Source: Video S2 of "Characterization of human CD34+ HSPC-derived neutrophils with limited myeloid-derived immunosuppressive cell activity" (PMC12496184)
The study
The authors grow neutrophils from human CD34+ blood stem and progenitor cells in serum-free Stemline II (SL-II) medium with G-CSF, select the CD16+ cells with magnetic beads, and compare them with neutrophils from donor blood (PMNs) in appearance, molecular content and function.

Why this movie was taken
It is one of four Taxiscan movies (PMNs or cultured cells, with HEPES+ medium or the chemoattractant fMLP). This one should show SL-II CD16+ cultured neutrophils with HEPES+ medium only, the negative control. Cells were lined up on a 5-micron chip at 37°C and move on uncoated glass. Single panel; no fluorescent marker is described for this assay. Images were taken every 30 s for 1 h (121 frames). No clock or scale bar is visible.

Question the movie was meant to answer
How do the cultured neutrophils behave on the chip when no chemoattractant is added: do they move, how much, and in any preferred direction?

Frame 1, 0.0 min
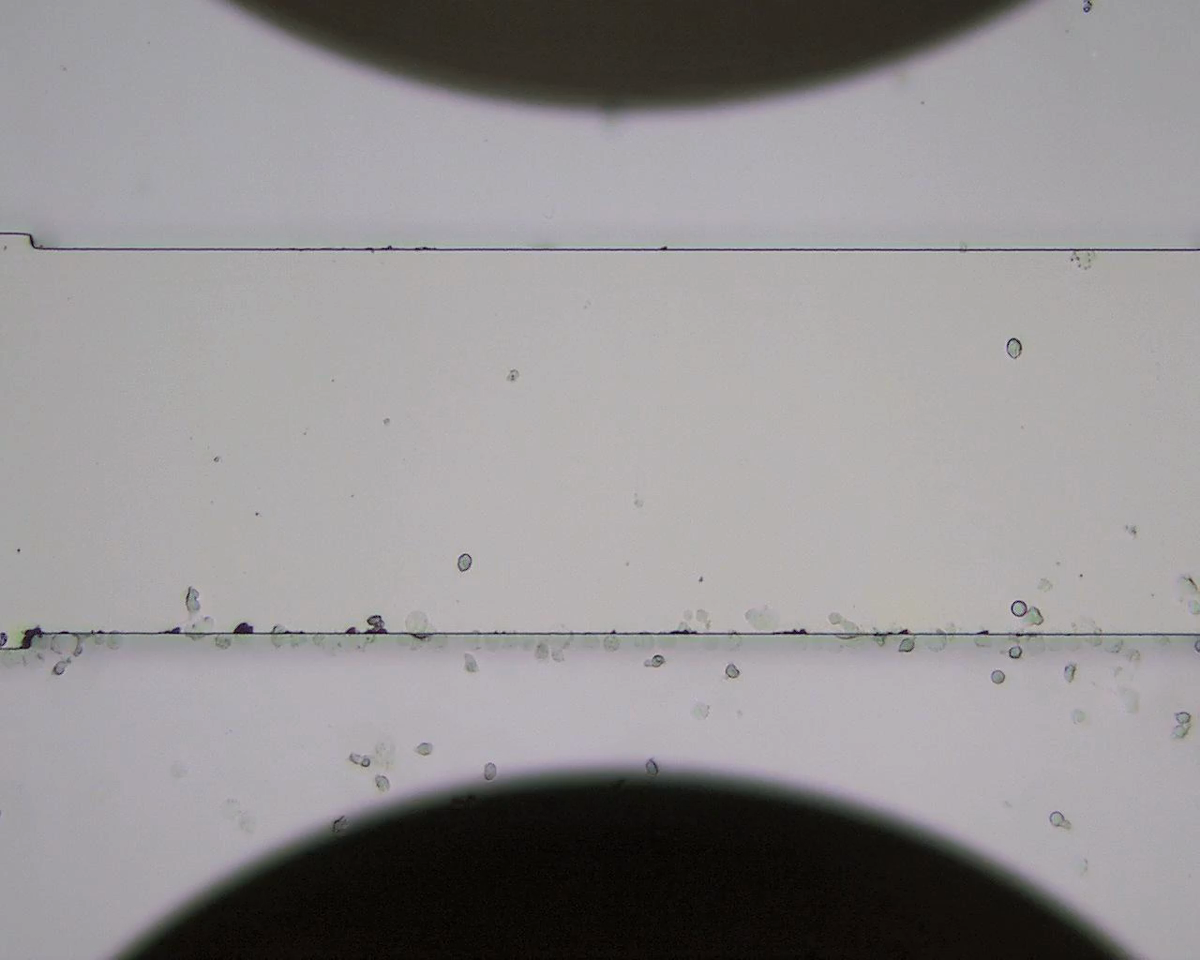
These are probably neutrophils grown from CD34+ progenitors and selected for CD16, a marker of late maturation, now being tested for whether they crawl without a chemical cue. Most sit along the loading edge of the chip or in the deeper compartment behind it. Ahead of them lies a terrace, probably about 5 µm deep, leading to the opposite compartment, where fMLP would be added in the stimulated version. Entering so shallow a gap would squeeze a cell of neutrophil size.

In neutrophils generally, fMLP binds the Gi-coupled receptor FPR1. PI3K and Rac signalling then drives actin assembly at the front, while RhoA and myosin II contract the rear. With HEPES+ medium alone there should be no imposed gradient, so any crawling would come from spontaneous polarity or from contact with glass and confinement, and should lack a shared direction.

At the start, the population is mixed. Some cells are round with sharp refractile rims, suggesting little spreading, while others are pale and irregular, probably flattened on the glass. A few pale cells already lie just inside the terrace, and isolated round ones lie farther in. One frame cannot tell whether these crawled there or were carried in during loading, so their positions are the baseline, not evidence of migration.

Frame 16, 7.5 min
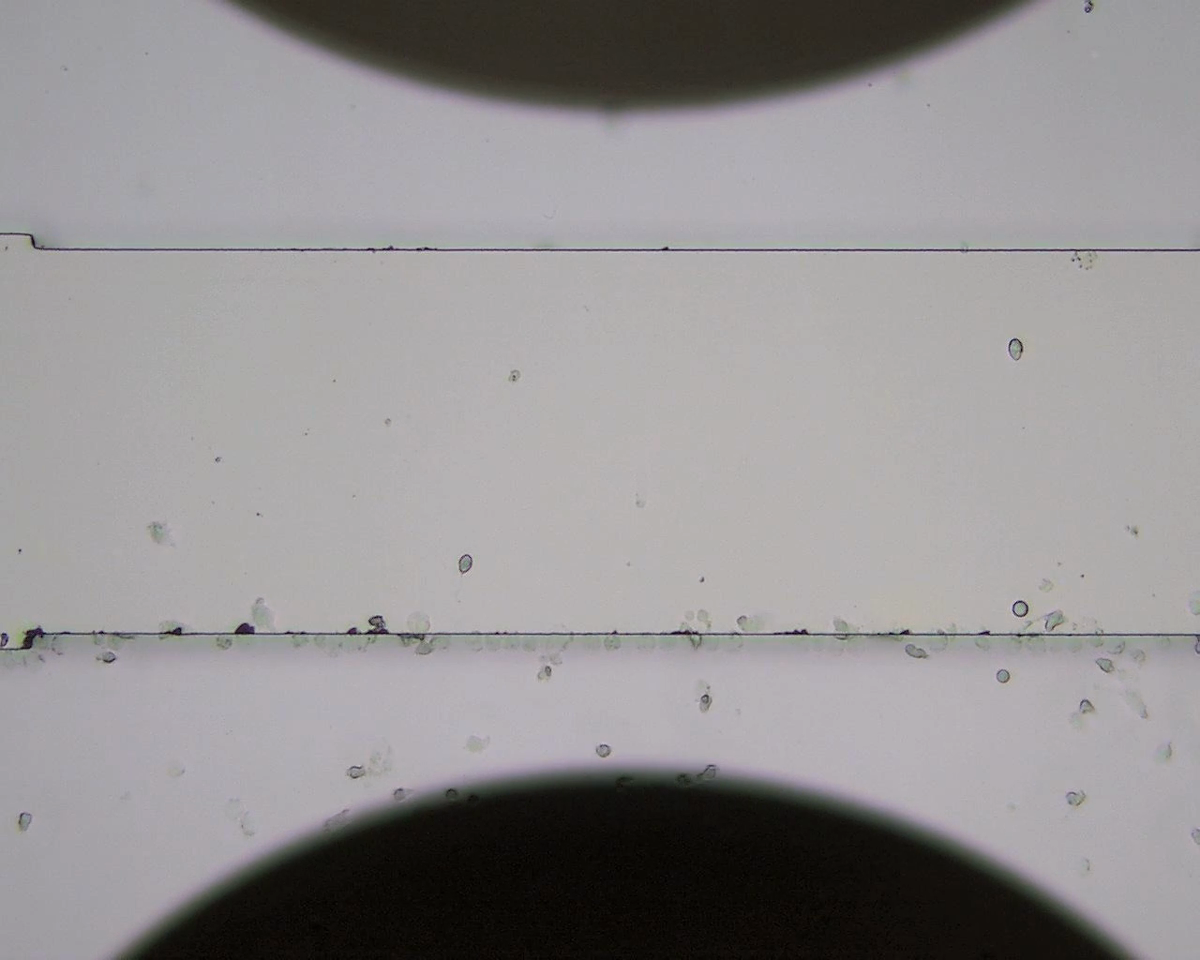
With no added chemoattractant expected, some of these cells crawl on their own. One cell just inside the terrace moves away from the loading edge, about four cell diameters in 7.5 min. It rounds up trailing a thin tail, becomes a teardrop with its tail toward the edge, then flattens into a pale, ruffled shape. This suggests alternating cycles: actin-driven spreading at the front, then probably myosin II-driven retraction of a sticky rear. The same cell passes through both refractile and pale states, so the two looks are not fixed cell classes.

A second cell squeezes out from the edge and spreads onto the terrace. Behind the edge, cells wander in differing directions: one slides along it, another moves away and then partly returns. That speaks against flow better than the still, round terrace cells do, because a cell about as wide as two gap depths is probably pinned between glass and roof. Those round cells were probably carried in during loading. The heading of one crawler is not evidence of chemotaxis, since cells lined up at an edge can enter the terrace only forward.

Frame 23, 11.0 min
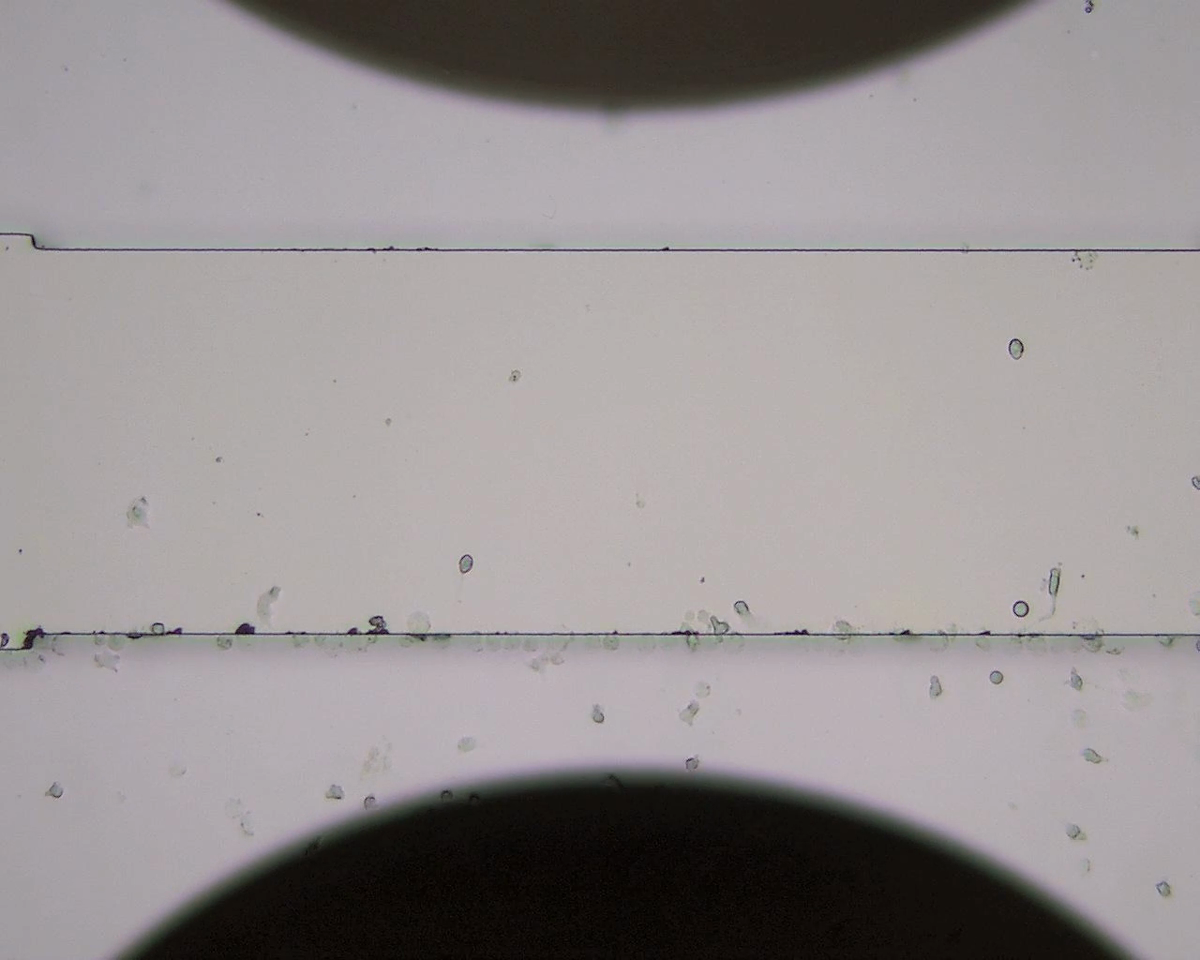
The cells keep crawling, but they reorient often and advance unevenly, as expected for polarity that arises spontaneously. The clearest case lies just inside the terrace, beside a stationary round cell. It first stretches along the loading edge, shortens by about 9 min, then extends into the terrace, and by 11 min it is a narrow body with a thin tail reaching back toward the edge. The old front probably lost its Rac-driven actin assembly and a new one formed to the side, while adhesion held the tail.

One cell makes the whole journey to the terrace. It crawls several diameters through the loading compartment, reaches the edge at about 10 min, squeezes across by 10.5 min and by 11 min has most of its body in the shallow gap. Beside it, another cell just inside the terrace alternates between pale and refractile with little progress.

The earlier lead crawler compacts, respreads and moves about two cell diameters, much of it sideways, so it keeps nearly its former speed but gains less ground forward. Most edge cells still have not entered, so motility is real but limited and variable.

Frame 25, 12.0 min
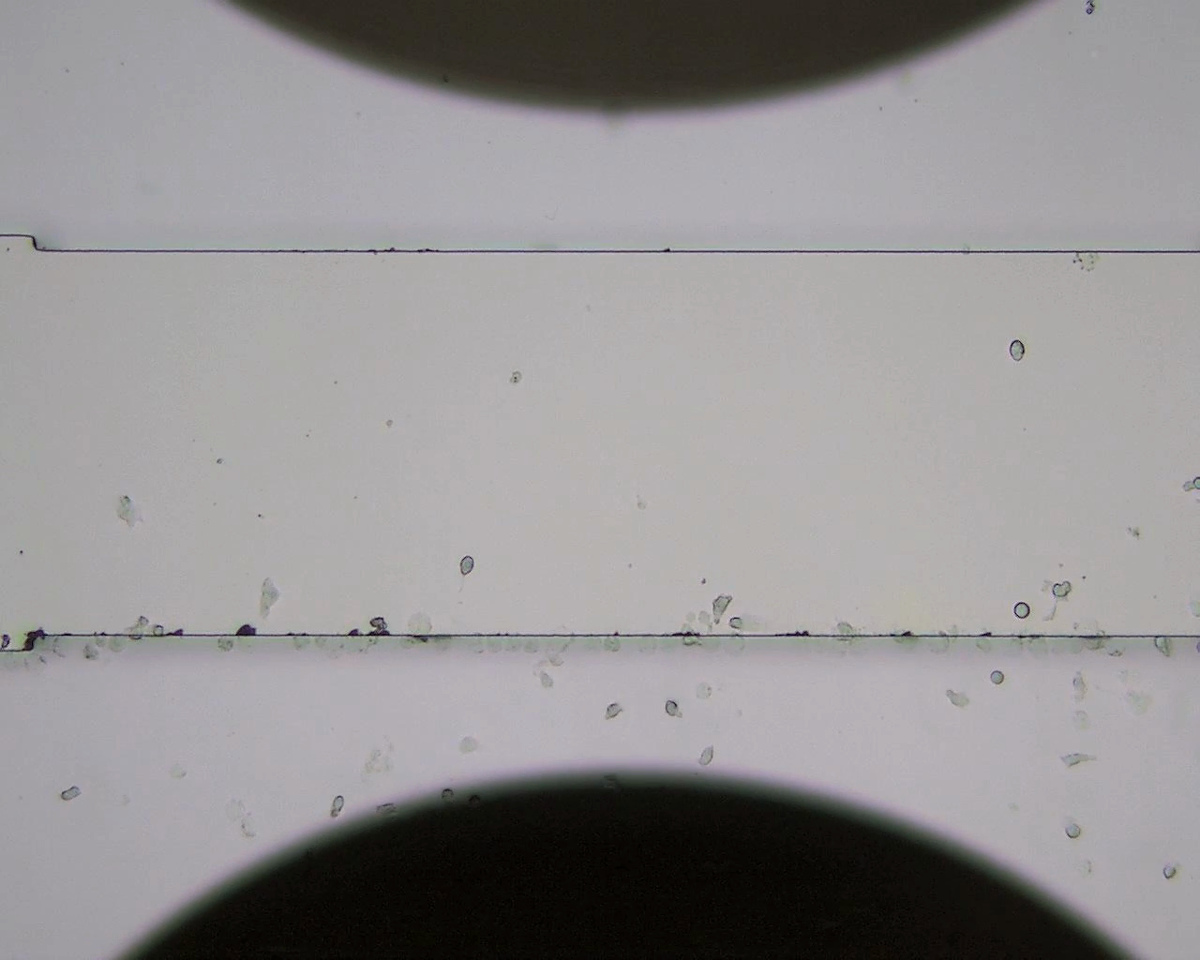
The cells keep breaking symmetry one by one, without agreeing on a direction. Two neighbours at the loading edge show this best: one elongates and pulls itself into the terrace, while the cell beside it, already inside, backs toward the edge. Opposite moves within a few cell widths argue against flow and against a strong shared gradient. They fit fronts forming independently in each cell, probably where local Rac and actin activity happens to win. Retreat also shows that entry is reversible. Another cell appears to push a ruffled front across the edge.

The narrow crawler beside the stationary round cell loses its elongated shape. Its body compacts and ruffles sideways, while the thin tail still reaches toward the edge, so adhesion there has not released and its advance stalls. The lead crawler shifts by under one cell diameter, mostly sideways.

Behind the edge, two cells move toward each other, each by about one diameter in a minute, and another moves away from the terrace.

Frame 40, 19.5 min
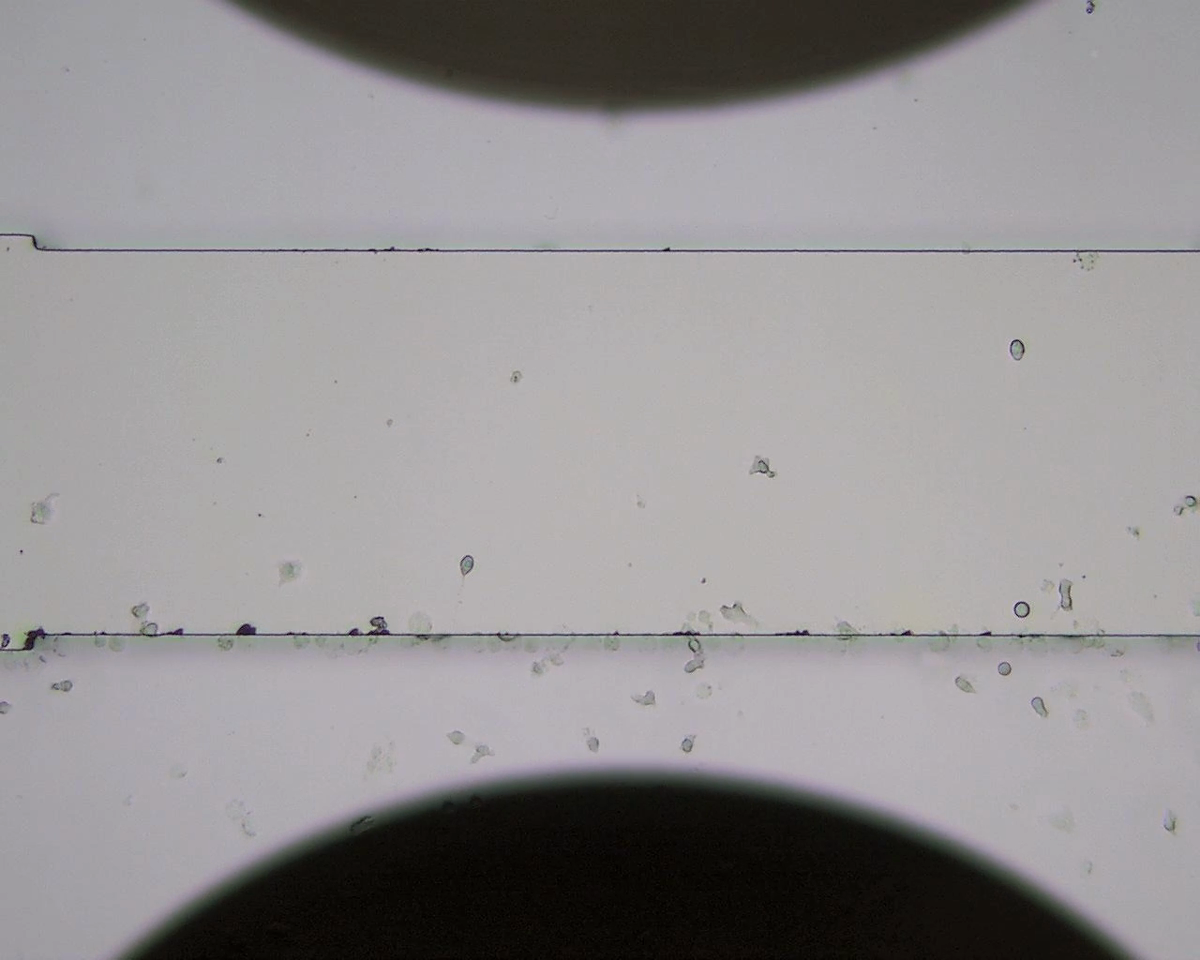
These cells can crawl persistently without an added attractant, yet their headings still differ. One cell from the neighbouring pair just inside the terrace advances about nine cell diameters toward the far compartment, more than a third of the terrace. It moves fastest between about 13 and 17.5 min, then slows as it stretches sideways into lobes. Several protrusions probably now compete for actin assembly, replacing one dominant front. Its neighbour stretches after it, trails a tail, then spreads near the edge with little net gain.

The earlier lead crawler travels about five diameters parallel to the edge. It drifts forward a little over one diameter, then gives that ground back, which argues against a strong shared gradient.

The crawler beside the stationary round cell repeatedly extends and shortens with almost no net progress, and its rear is the likely reason. The tip of its thin tail stays at the same spot near the edge throughout, while the body swings and stretches around it. Front protrusion works, but the rear has not let go; in neutrophils, uropod release needs RhoA and myosin II (PMC9630475). Behind the edge, cells keep exchanging places. The long run shows locomotor capacity, not chemotaxis.

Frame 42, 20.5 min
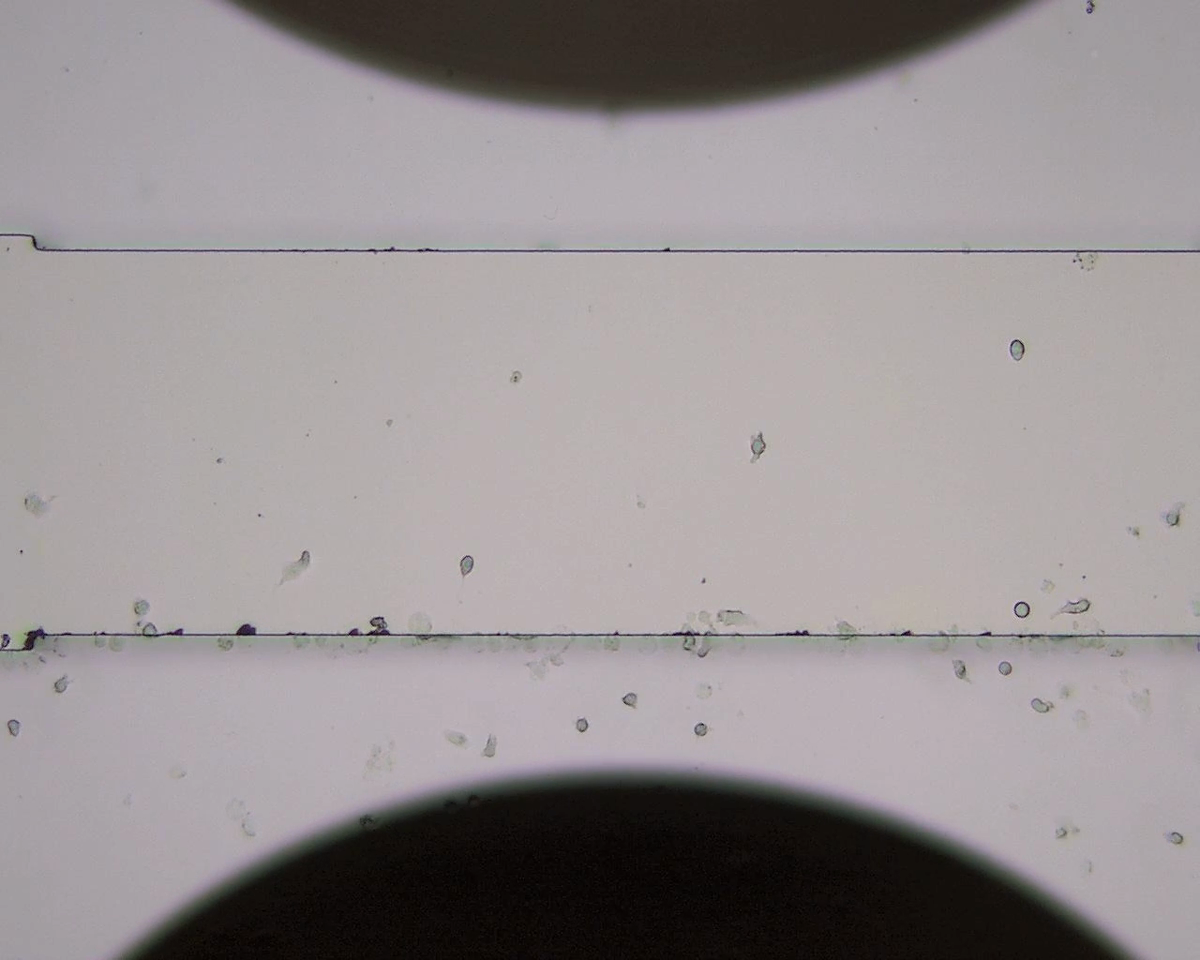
The cells resolve competing protrusions into a single axis within a minute, yet still choose different axes. The farthest-advanced crawler shows this: its lobes give way by 20 min to one refractile front and a pale rear pointing back to the loading edge. It then compacts, having gained about one cell diameter. This supports the earlier idea of competing fronts. Probably one Rac-actin front won, while myosin II pulled in the rear.

The crawler beside the stationary round cell instead turns its axis by about 90°. It contracts from its elongated shape, then re-extends along the edge, away from the round cell. It pivots rather than travels, because the tip of its thin tail is still held at the same spot. Another flattened terrace cell polarises into a compact front with a pale trailing body, while one at the side of the field moves about one diameter back toward the edge.

Behind the edge, two cells approach the terrace and others move away, so there is still no shared heading.

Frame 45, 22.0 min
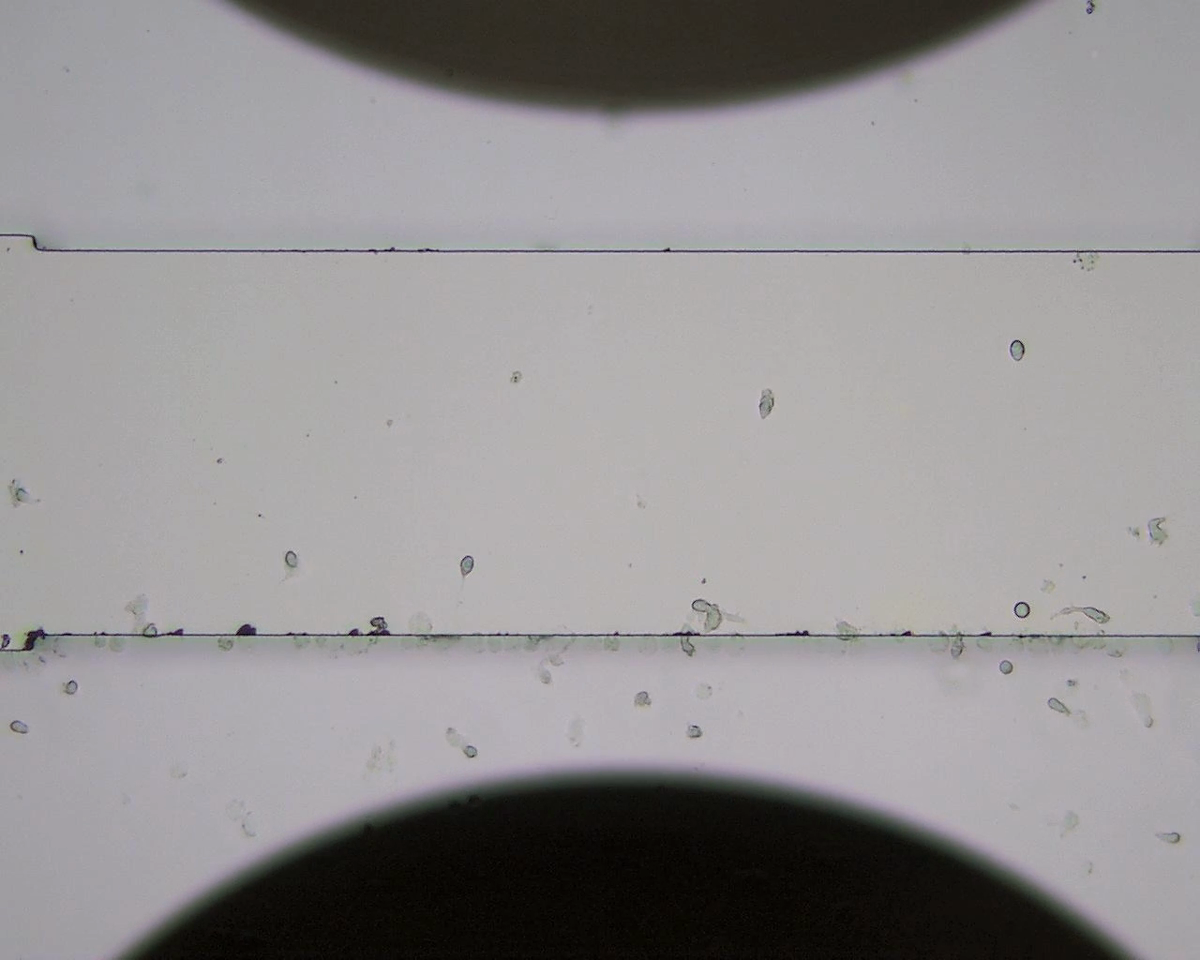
The cells still polarise independently, and the farthest-advanced crawler shows the payoff of settling on one axis. It advances a further two or so diameters toward the far compartment in 1.5 min, changing from a pale, broad form to a narrow body tapering toward the loading edge. This fits a dominant actin-driven front with a contractile rear.

A new cell crosses from the loading compartment onto the terrace at about 21 min and spreads into a pale, rounded form within 30 s. The farthest crawler's former neighbour narrows just ahead of it, slides along the edge trailing a tail, and the two touch. The crawler beside the stationary round cell advances about one diameter the opposite way, stretching further from its held tail. The terrace cell that had polarised instead draws up into a compact body with almost no travel, so polarity alone does not ensure migration.

Behind the edge, a round refractile cell turns pale almost in place within 30 s. It probably flattened rapidly, while nearby cells stay refractile, which argues against a focus shift of the whole field.

